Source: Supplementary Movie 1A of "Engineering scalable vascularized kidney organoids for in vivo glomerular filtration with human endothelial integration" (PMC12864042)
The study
The authors grow kidney organoids from human pluripotent stem cells in stirred bioreactors, let them fuse into sheets, and implant the sheets in dorsal skinfold chambers on the backs of immunodeficient NSG mice. They then image the living implant through the chamber window.

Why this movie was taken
It follows one of two fluorescent dextrans injected together into the mouse's bloodstream about 10 min before imaging, 6 to 11 days after implantation. Red should be the large dextran (500 kDa, Cy5); the frames carry no channel label, so this comes from the supplement's legend. The small dextran (3 kDa, FITC) is shown in the companion movie, 1B. This is multiphoton intravital microscopy, shown as a single-panel 3D volume in a wire-frame box. The methods give stacks of 5–15 optical sections, 5–7 µm apart, every 30 s. The printed clock runs from 0:00:00 to about 0:06:53. Scale bar 20 µm. No structures are labelled.

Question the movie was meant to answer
Where is the large dextran within the imaged volume, and does its distribution change over time?

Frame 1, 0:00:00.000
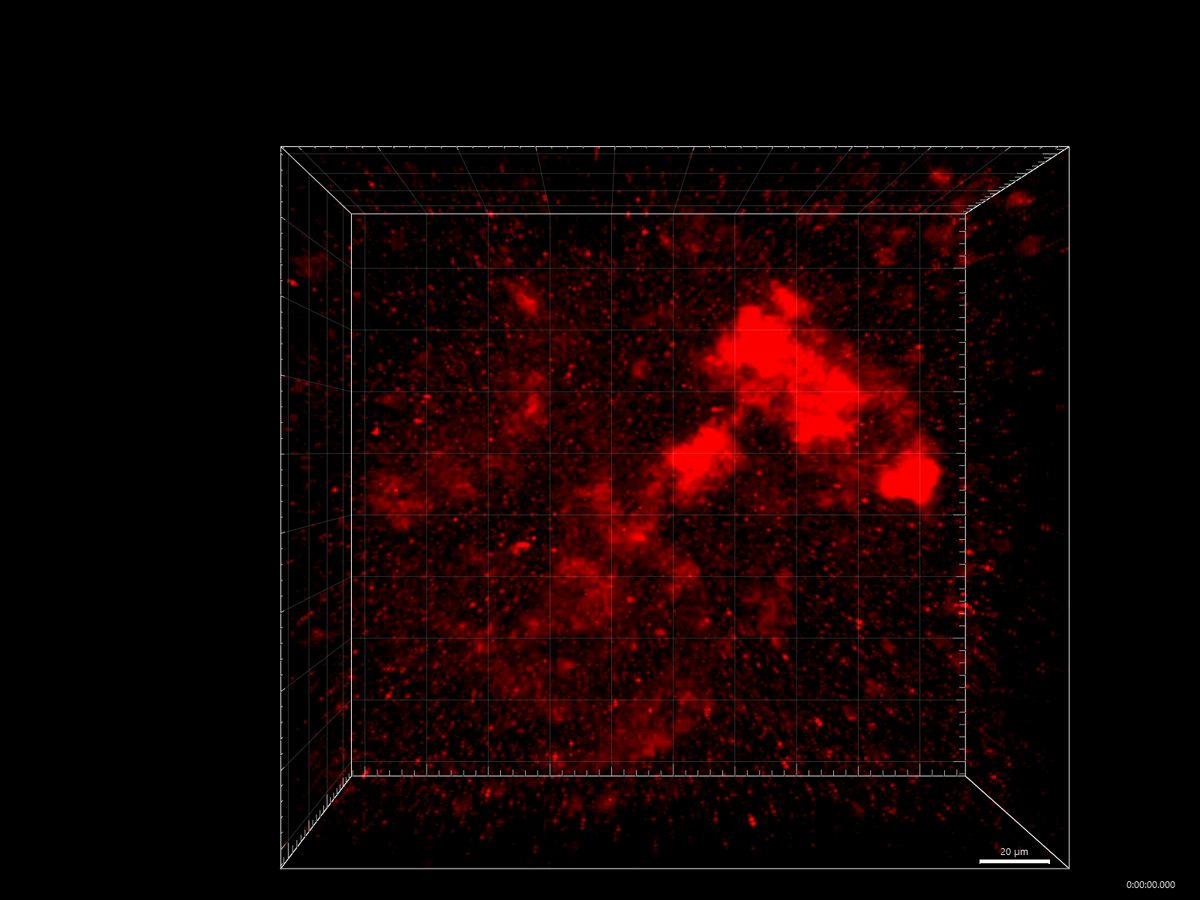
The tissue is a human kidney organoid sheet living in a mouse skinfold. Organoids like this form podocyte clusters and tubule segments, but without a circulation nothing can be filtered. After implantation, host vessels can grow in and connect with human endothelium, bringing mouse blood to the podocytes. In a mature kidney, fenestrated endothelium, basement membrane and podocyte slit diaphragms pass 3 kDa dextran freely but hold back 500 kDa dextran. The large tracer therefore tests two things: whether blood reaches this region, and whether the vessel walls keep so large a molecule inside.

About ten minutes after injection, the large dextran has already reached the implant, and it is unevenly distributed. It is concentrated in an irregular, elongated body some 50 µm long and two compact ones about 15–20 µm across, with sharp drops to dark tissue between them. These are probably blood-filled segments of a wide, irregular vessel bed, perhaps a capillary tuft, though no label identifies endothelium or podocytes. Leaked pools, or uptake by phagocytes, could look similar. A fainter trail leading away from one compact body may be deeper vessel or escaped tracer. The scattered specks are probably mostly detector noise. One frame cannot show flow or leakage, and display saturation hides concentration differences within the bright bodies.

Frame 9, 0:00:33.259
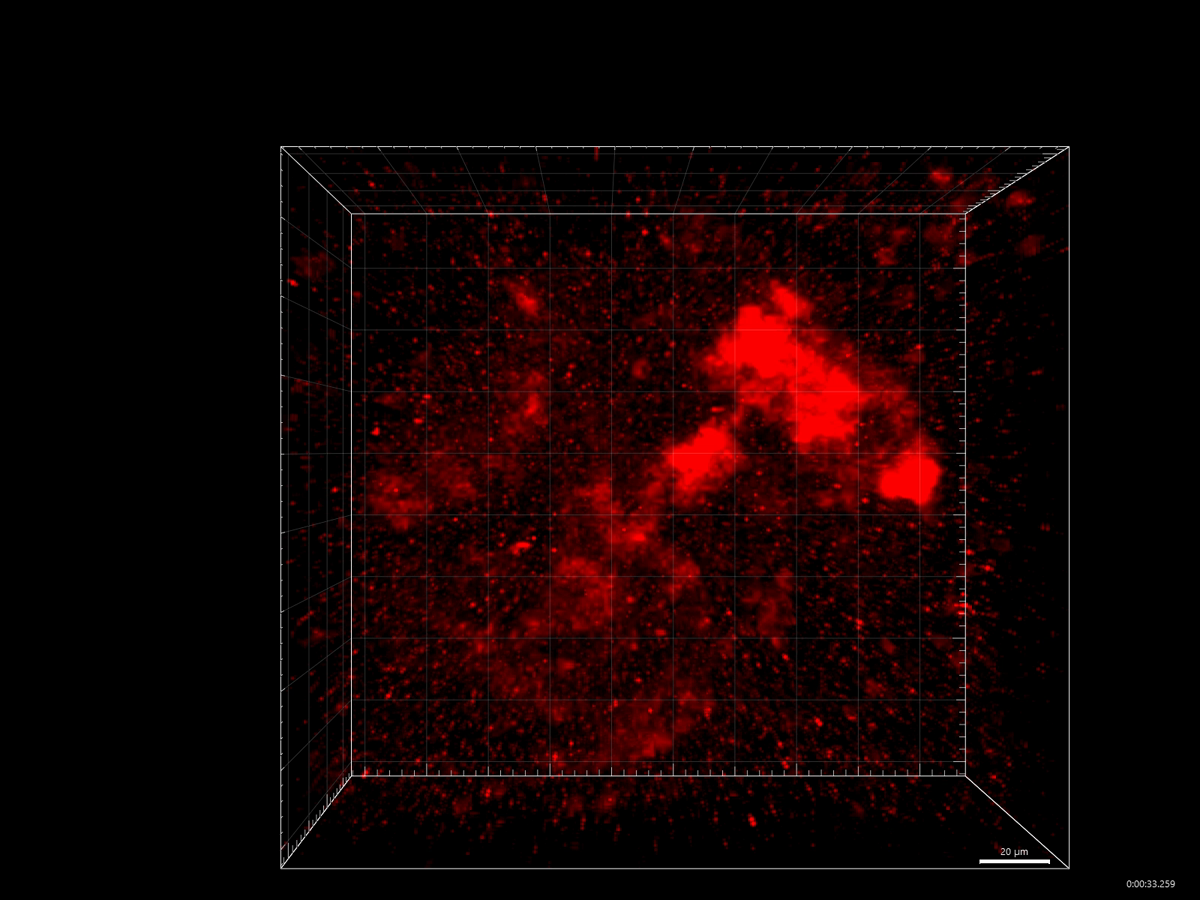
The large dextran has not yet been sampled a second time, because the same stack stays on display through these 33 seconds. The elongated body, the two compact ones, the fainter trail and the dark tissue all match the first frame, and even the finest specks keep their positions and brightness. Detector noise should differ between separate scans, and living tissue usually shifts a little with breathing and pulse, so a match this exact points to one held stack. It also fits the roughly 30-second sampling.

The steadiness therefore says nothing about whether vessel walls are holding the tracer in, nor whether blood is moving. Perfused vessels, stagnant pools and uptake by phagocytes all remain open. A new scan will test whether the tracer spreads, although flowing plasma that is evenly filled with dextran would look steady even then.

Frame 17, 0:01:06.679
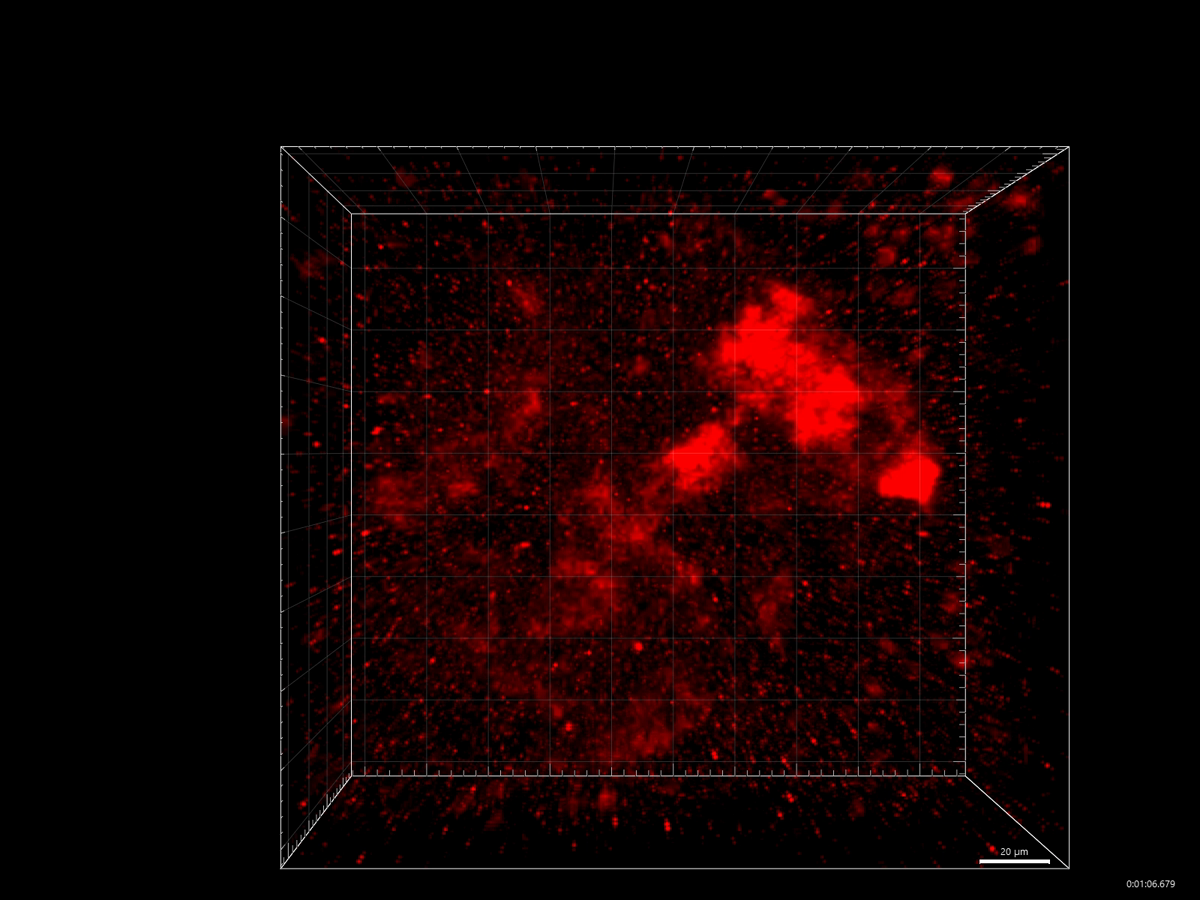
The large dextran stays in the same elongated body and two compact ones in what is now clearly a second scan, so the pattern belongs to the tissue. The picture changes once, just after the previous frame, then holds. Most fine specks are replaced at that step, which supports detector noise for them; the matching specks earlier came from one stack being held on display. A few faint rounded spots about 5 µm wide persist, perhaps small vessel segments or cells that have taken up tracer.

Between the scans, the elongated body's margin and the compact body beside the faint trail lose a little solid signal, while the other compact body barely changes. Passing blood cells, which exclude dextran, or slight tissue movement could cause this, as could noise. No halo spreads into the dark tissue, and the trail does not brighten. That fits retention of the large tracer, but two scans about 30 seconds apart cannot rule out slow leakage, or separate flowing plasma from a stagnant pool.

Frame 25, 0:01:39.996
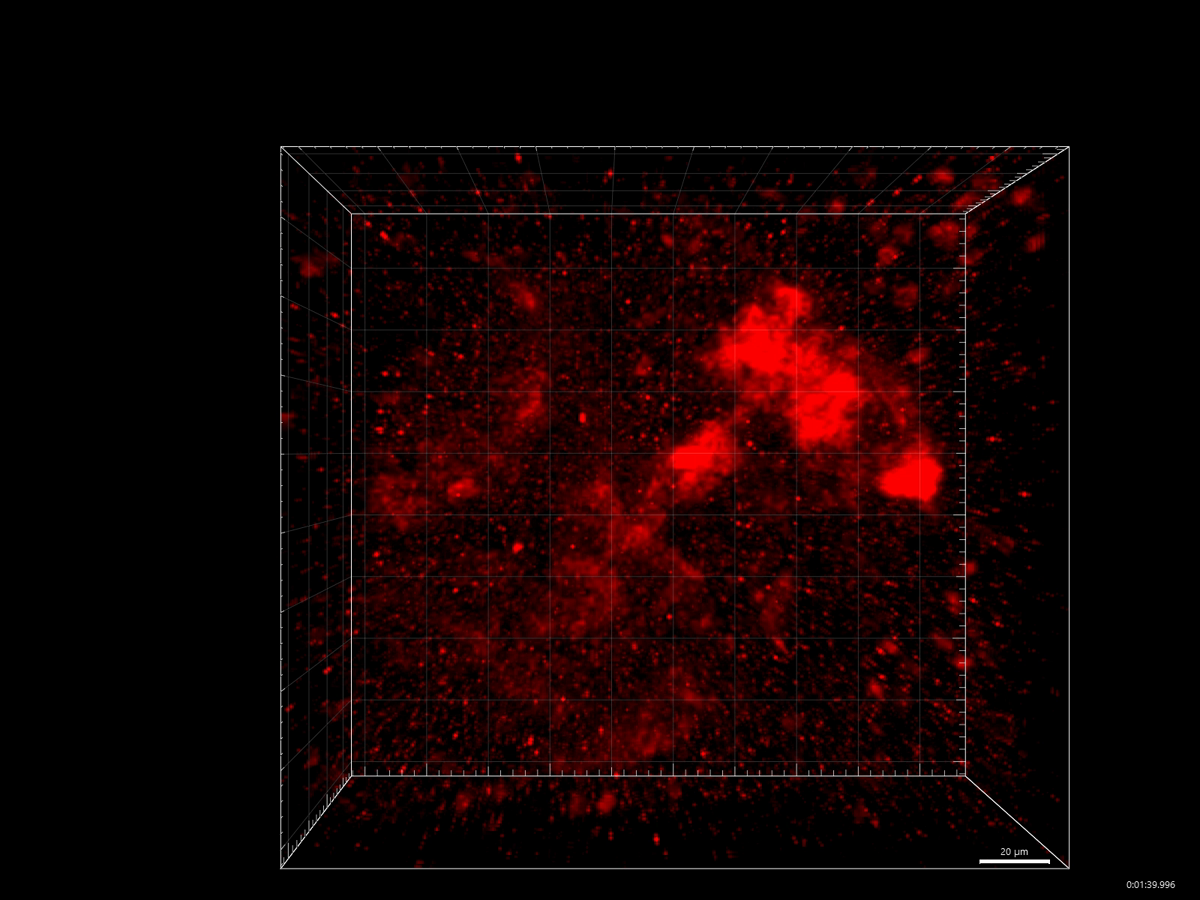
The large dextran keeps its main pattern in a third scan, which appears just after the previous frame and then holds. The elongated body again loses solid signal, mostly between its two lobes, so it looks more lacy. Red cells, which exclude dextran, could produce such gaps in plasma as they pass or pack together, but bleaching, tissue movement in depth or noise could too. The trail has also dimmed by roughly a tenth since the first scan, the opposite of a growing leak.

The compact body beyond the elongated one keeps its solid core, and its soft edge is no wider than in the first scan, so it gives no sign of early leakage. A faint curved strand between the two is a little clearer. This strand may be a narrow vessel joining them, which would favour a connected bed over separate pools, but one scan is thin evidence. The rounded spots about 5 µm wide persist while the fine specks change again, so the spots are probably real structures. Retention remains the simpler reading, but flow is still undemonstrated.

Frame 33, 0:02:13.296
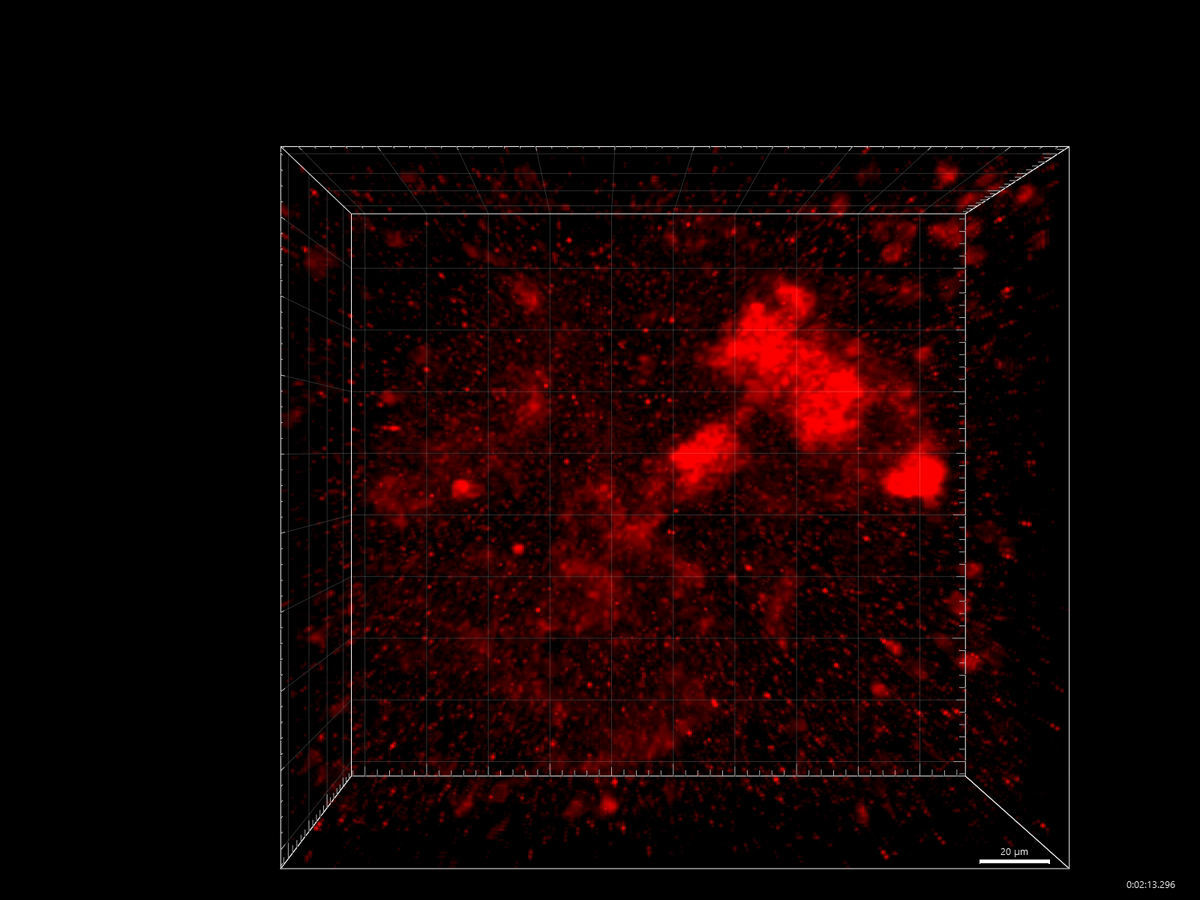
The large dextran stays in the same three main bodies in a fourth scan, which appears just after the previous frame and then holds. The tissue has moved slightly: the far compact body and the rounded spots near it shift together by about 1 µm, while spots on the opposite side barely move. Breathing or slow tissue drift could do this, so small changes at the margins need caution.

The elongated body's upper lobe loses roughly a fifth of its solid core and looks more granular, while the two compact bodies change little. Changing red-cell packing, a shift in depth or bleaching could explain this, since saturation could hide dimming in the brightest body. The curved strand is now more diffuse, which weakens the case for a joining vessel. The trail has faded by about a sixth since the first scan and the dark tissue does not brighten, so retention still fits and no leak is growing there, but flow is not demonstrated.

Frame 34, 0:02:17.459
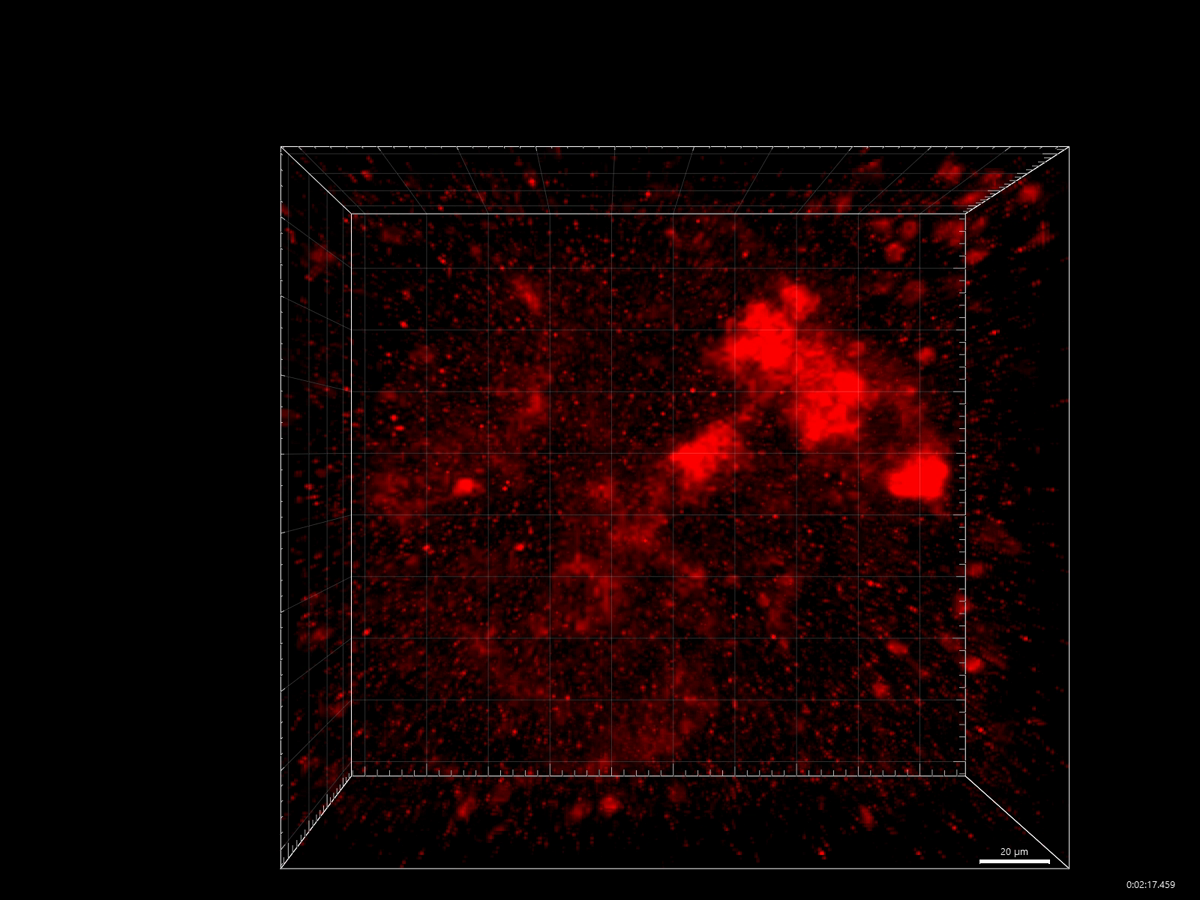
The large dextran stays in the same three bodies in a fifth scan. The tracer need not have rearranged in four seconds, because the previous scan had been held on display and the two samples are probably about 30 seconds apart.

The elongated body's upper lobe regains only a little of its solid core, well short of what it has lost since the first scan, and a darker cleft now sets off the small knob at its tip. So slight a recovery could be plasma and red cells repacking inside a vessel, but scan noise or a small change in depth could do the same, and it does not exclude bleaching.

The far compact body and neighbouring spots shift together by about 1 µm again, and spots on the opposite side move less, so tissue movement continues. The far body stays solid and its soft edge does not spread. The trail and dark tissue do not brighten, so no leakage is evident, but flow remains unproven.

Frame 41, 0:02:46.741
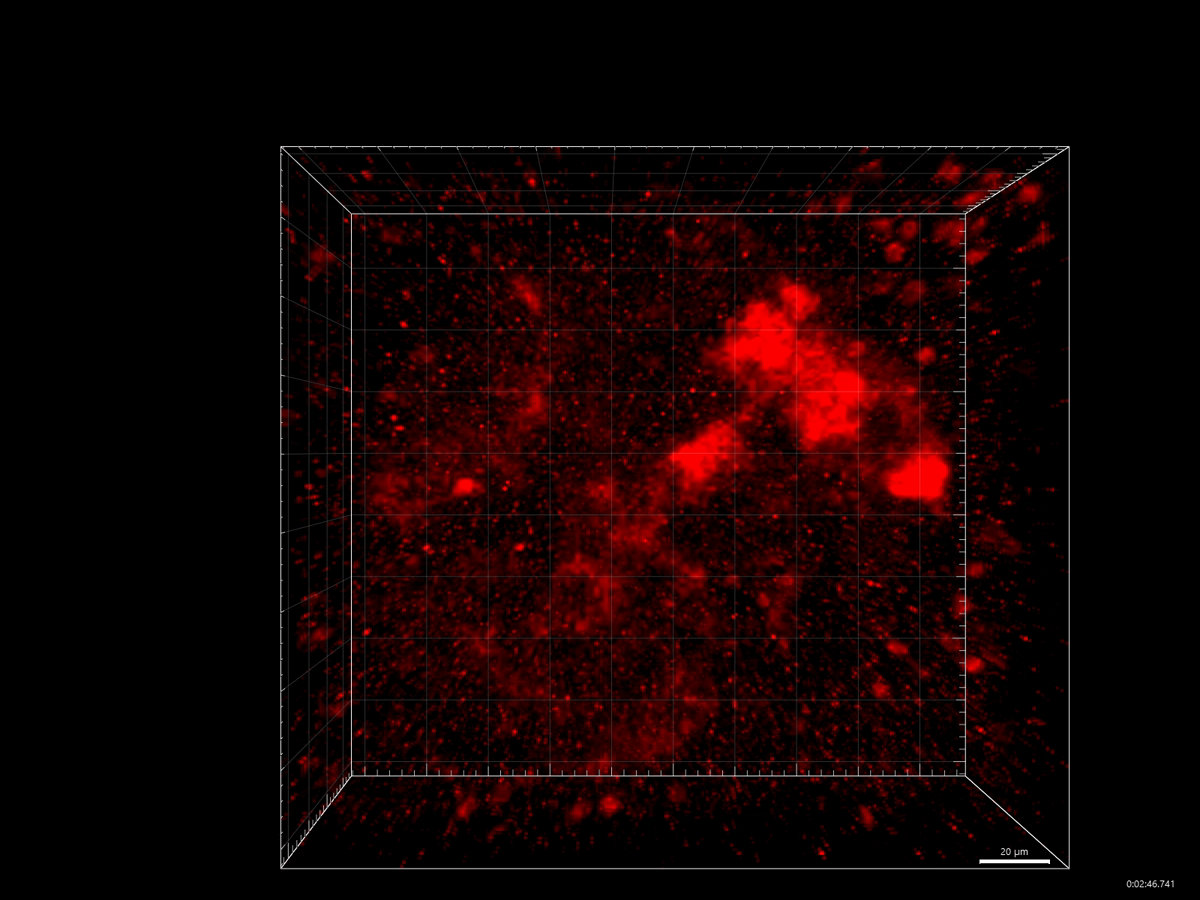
The large dextran shows no visible change over these 29 seconds, but this is not a new measurement of the tissue. The three main bodies, the trail and even the fine specks, which differed between earlier scans, all match the previous frame, so the fifth scan is evidently still on display.

The upper lobe's slight recovery and the cleft beside its terminal knob therefore still rest on one scan, and their persistence here does not show that plasma and red cells have settled into a stable arrangement. Likewise, the unchanged dark tissue adds nothing to the case for retention, and the stillness does not mean that flow has stopped. The next scan can test whether the lobe resumes the thinning seen across the earlier scans, as a steady movement in depth might produce, or fluctuates, as changing red-cell packing might.

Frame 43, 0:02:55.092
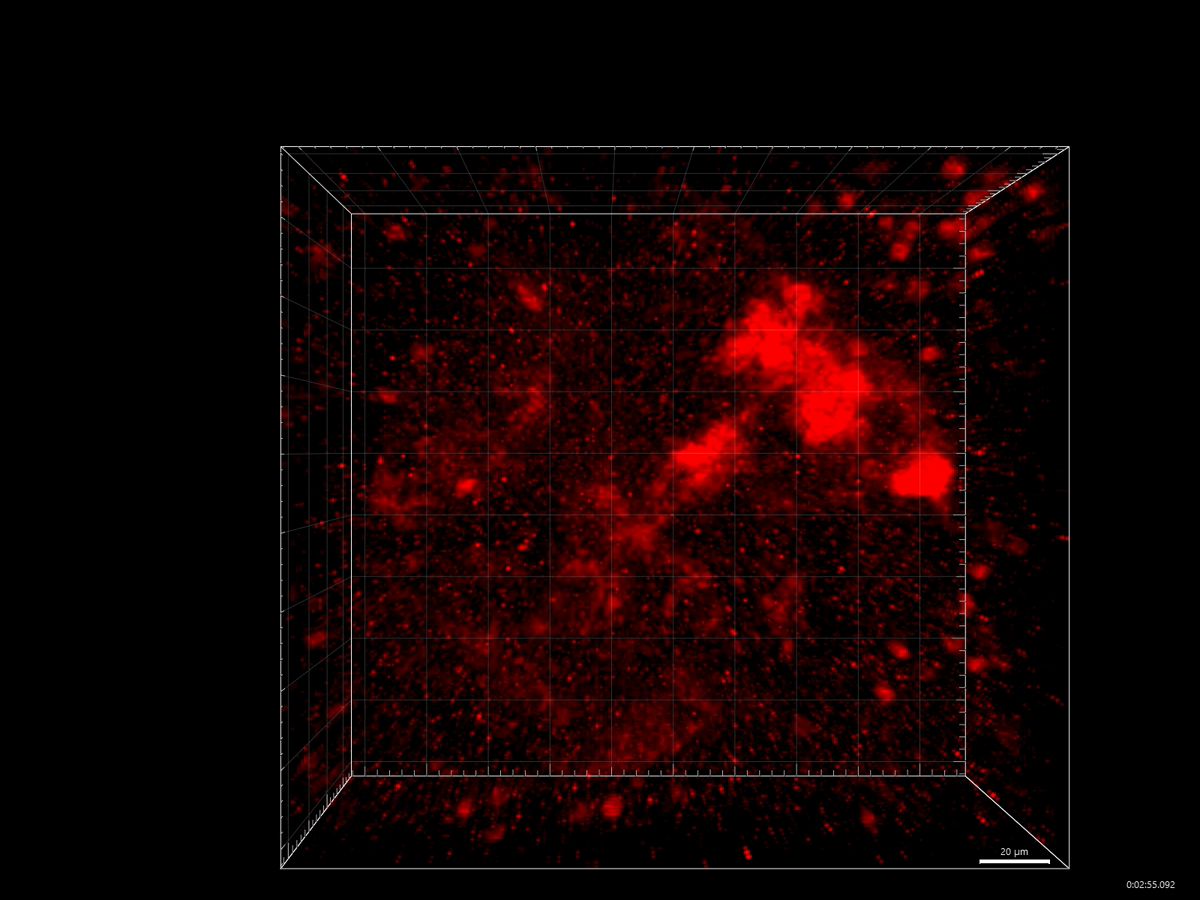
The large dextran stays in the same three bodies in a sixth scan, but the two lobes of the elongated body now change in opposite directions. The lower lobe fills into a more solid core, while the upper lobe becomes somewhat patchier and the cleft beside its terminal knob is partly bridged. Uniform bleaching or a general fall in plasma tracer would not produce that pattern. Red cells and plasma repacking within a wide vessel could, but so could a slight tilt or depth shift, since the optical sections are 5–7 µm apart.

Movement is certainly present: the far compact body and its neighbouring spots shift together by about 1 µm again, in the same direction as before, which suggests slow drift more than breathing. The far body stays solid, while the one beside the trail thins along its lower side. No halo spreads from any of them and the trail does not clearly strengthen, so retention still fits, without direct evidence of flow.

